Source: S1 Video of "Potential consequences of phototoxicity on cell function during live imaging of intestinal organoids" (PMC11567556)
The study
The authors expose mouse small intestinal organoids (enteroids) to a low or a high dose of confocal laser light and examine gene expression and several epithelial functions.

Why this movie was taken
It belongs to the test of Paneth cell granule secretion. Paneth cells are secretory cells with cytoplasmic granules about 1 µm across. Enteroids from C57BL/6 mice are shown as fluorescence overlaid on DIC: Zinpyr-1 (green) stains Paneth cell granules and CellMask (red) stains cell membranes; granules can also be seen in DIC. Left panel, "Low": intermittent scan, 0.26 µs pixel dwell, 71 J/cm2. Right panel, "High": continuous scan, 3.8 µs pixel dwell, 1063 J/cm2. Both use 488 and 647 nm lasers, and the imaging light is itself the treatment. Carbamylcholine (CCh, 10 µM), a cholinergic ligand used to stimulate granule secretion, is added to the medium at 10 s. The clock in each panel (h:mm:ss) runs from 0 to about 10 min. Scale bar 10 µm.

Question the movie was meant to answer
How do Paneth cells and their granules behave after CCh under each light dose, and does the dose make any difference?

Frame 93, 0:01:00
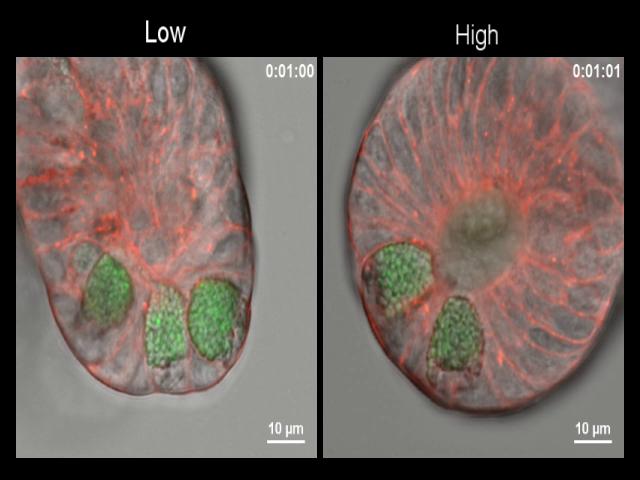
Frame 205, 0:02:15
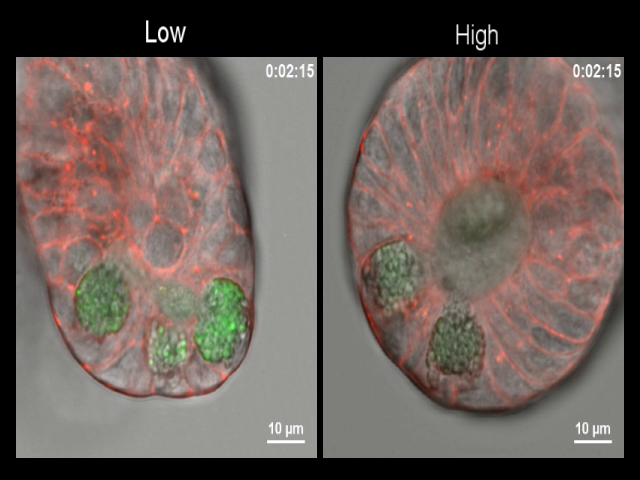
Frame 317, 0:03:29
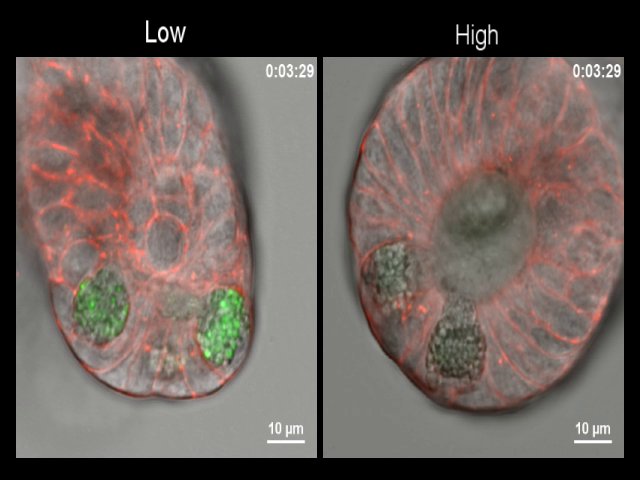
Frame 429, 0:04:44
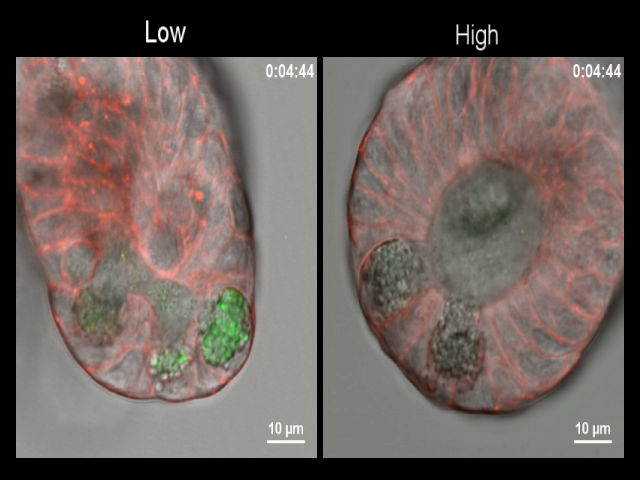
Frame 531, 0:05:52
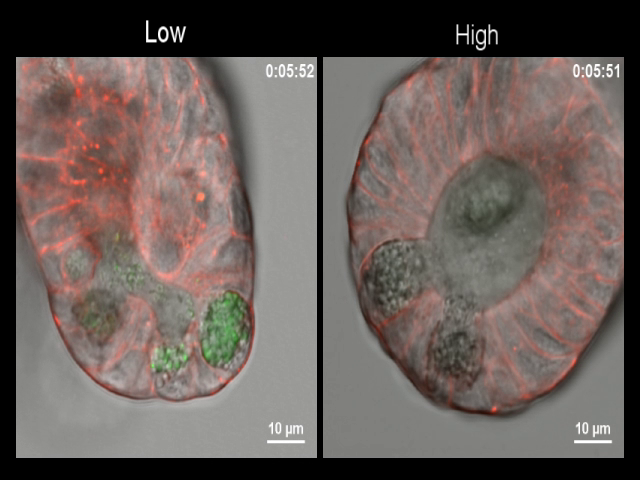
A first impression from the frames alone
The lumen separates into two zones that do not mix as the Paneth cells discharge. Seen: before discharge the luminal material is a diffuse cloud. From about 1:24 to 4:15 a smoother, paler zone widens on the Paneth side, while the old material becomes a coarser, darker, sharper-edged mass on the far side. The boundary lasts to the end. Inference: new fluid and granule contents may enter locally and push back or compact an older gel of mucus and shed material, so antimicrobials would stay concentrated near the crypt base instead of mixing. The notes treated the cloud as nearly unchanged. Slow focus drift and a plane step near 4:15 could sharpen the boundary, although the zoning starts before that step.

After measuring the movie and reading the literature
Two lumen zones existed before the drug arrived
In the one strongly lit mini-gut filmed, the dark clump and the paler space in its cavity are both there before the stimulant is added; the cavity then swells about two- to threefold in area and both parts grow, so the film does not show Paneth cells creating a new zone or squeezing the old material.

The tests that would settle mixing, a z-stack, a luminal tracer and blocked fluid secretion, cannot be run on this movie. What follows rests on one lumen, 1 of 1 High enteroid. The claim is that this lumen divides into two zones as its Paneth cells discharge, new secretion pushing back an older gel. The zones are visible; their formation during discharge is not confirmed.

CCh is added at 10 s. At 0-8 s the DIC already shows the pale region, dark front band and brighter core, with grey levels 110, 70 and 98 against 108, 68 and 97 at 63 s. The body at 63 s matches 7 s at a correlation of 0.95 and shifts with the Paneth cells. Independently, green is about 1.4-1.5 times higher in the far zone at 7-12 s. The first reader's own refuting condition, zones present before CCh, is met.

What changes is lumen size. Its section grows from 4776 px at 62 s to 8352 px at 251 s, an interval without a focus step, and to about 12800 px at the end. The pale zone does widen, but its share stays near one half. Had all the growth to 251 s been on the Paneth side, the share would be 0.72; it is 0.48, and no threshold or cut I tried moved it by more than 0.04 over that interval. The body's front moves 10 px and its rear edge 30 px, so in this section it lengthens instead of compacting.

Several measurements lean the other way. The boundary sharpens from 1.9 to 3.7 before the first focus step; DIC contrast rises from 37 to about 50; the pale zone is slightly smoother until 251 s. The green ratio does not fall, though it is not monotonic and ends near background. These fit dilution of the near zone, inflation thinning the tissue, or focus. Later focus steps alter lumen area by +20% and -12%.

I infer an old luminal body in an inflating lumen. Its nature and the cause of inflation are untested. Such contents are ordinary: Fig 3a shows them at time 0 in 3 of 3 enteroids, one of them unlit, none with CCh. Organoid inflation is known. In the nearest paper opened, injected fluorescein reached Paneth surfaces immediately. The passages read in the source say nothing on zoning; Fig 4a shows another High lumen widening, its green uneven at 3 min and more even at 6 min. That antimicrobials stay concentrated near the crypt base is untested, and nothing here can be read as a dose effect.

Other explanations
1. First reader's version (local entry compacts an old gel, contents stay unmixed): about 0.05. For: boundary persists, front moves 10 px away, granular material lingers at the Paneth mouth late. Against: zones predate CCh, equal growth, body lengthens in this section. Its key tests, a luminal tracer, mucus label and secretion inhibitors, were not done.
2. Pre-existing body stays distinct while new fluid dilutes the near zone: about 0.35; compatible with the best explanation. For: green ratio with background removed is 1.48 (7 s), 1.83 (62 s), 2.23 (119 s), 1.63 (220 s), 1.84 (251 s), and higher later. Against: it is not monotonic, the green difference itself falls 7.3 to 4.1 by 251 s with bleaching, and late pale values are within 2-5 grey levels of background. In Fig 4a High, luminal green is uneven at 3 min but looks more even at 6 min.
3. Purely optical (out-of-focus lumen roof or floor): about 0.2. For: area, and at the second step edge gradient, change with focus; the shadow runs beyond the lumen outline. Against: confocal green is also higher there before CCh, though lumen thickness could cause that.
4. Dose effect: cannot be judged from one Low and one High enteroid of different geometry.

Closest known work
Nearest opened: PMC6389922 (passages), same group: 10 uM CCh drives granules into the enteroid lumen within 10 min, and injected fluorescein reaches Paneth apical surfaces immediately. Same system and stimulus; no luminal zones in the passages read. Left as new: at most, that one pre-existing luminal body stays distinct during inflation, n = 1.
PMC11082751 (passages): TNF-alpha swells organoids, bumetanide-sensitively, to a lumen with fluid, cells or cell fragments; hours, other stimulus.
PMC10575728 (passages): CFTR-dependent lumen inflation; no Paneth discharge in the passages read.
Abstract only, not opened: PMC6155010, PMC10937908.

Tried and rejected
Cannot be run: z-stack, luminal tracer, mucus label, chloride-secretion inhibitors, no-CCh or focus-only control, second movie. Phase correlation gave near-zero drift and was not trusted alone; wall templates moved up to about 4 px per interval. Two outline methods differ on size (5710 versus 4426 px at 7 s; growth 2.2- versus 2.9-fold) but agree on direction; at the loosest threshold the share rises 0.42 to 0.45 from 62 to 251 s, slightly against equal growth. Late outlines may include part of the Paneth openings. The inner mass edge jumps at focus steps and was not used. The green ratio was tried as a mixing test and is undecided. Searches for Paneth contents retained at the crypt base found nothing directly comparable.

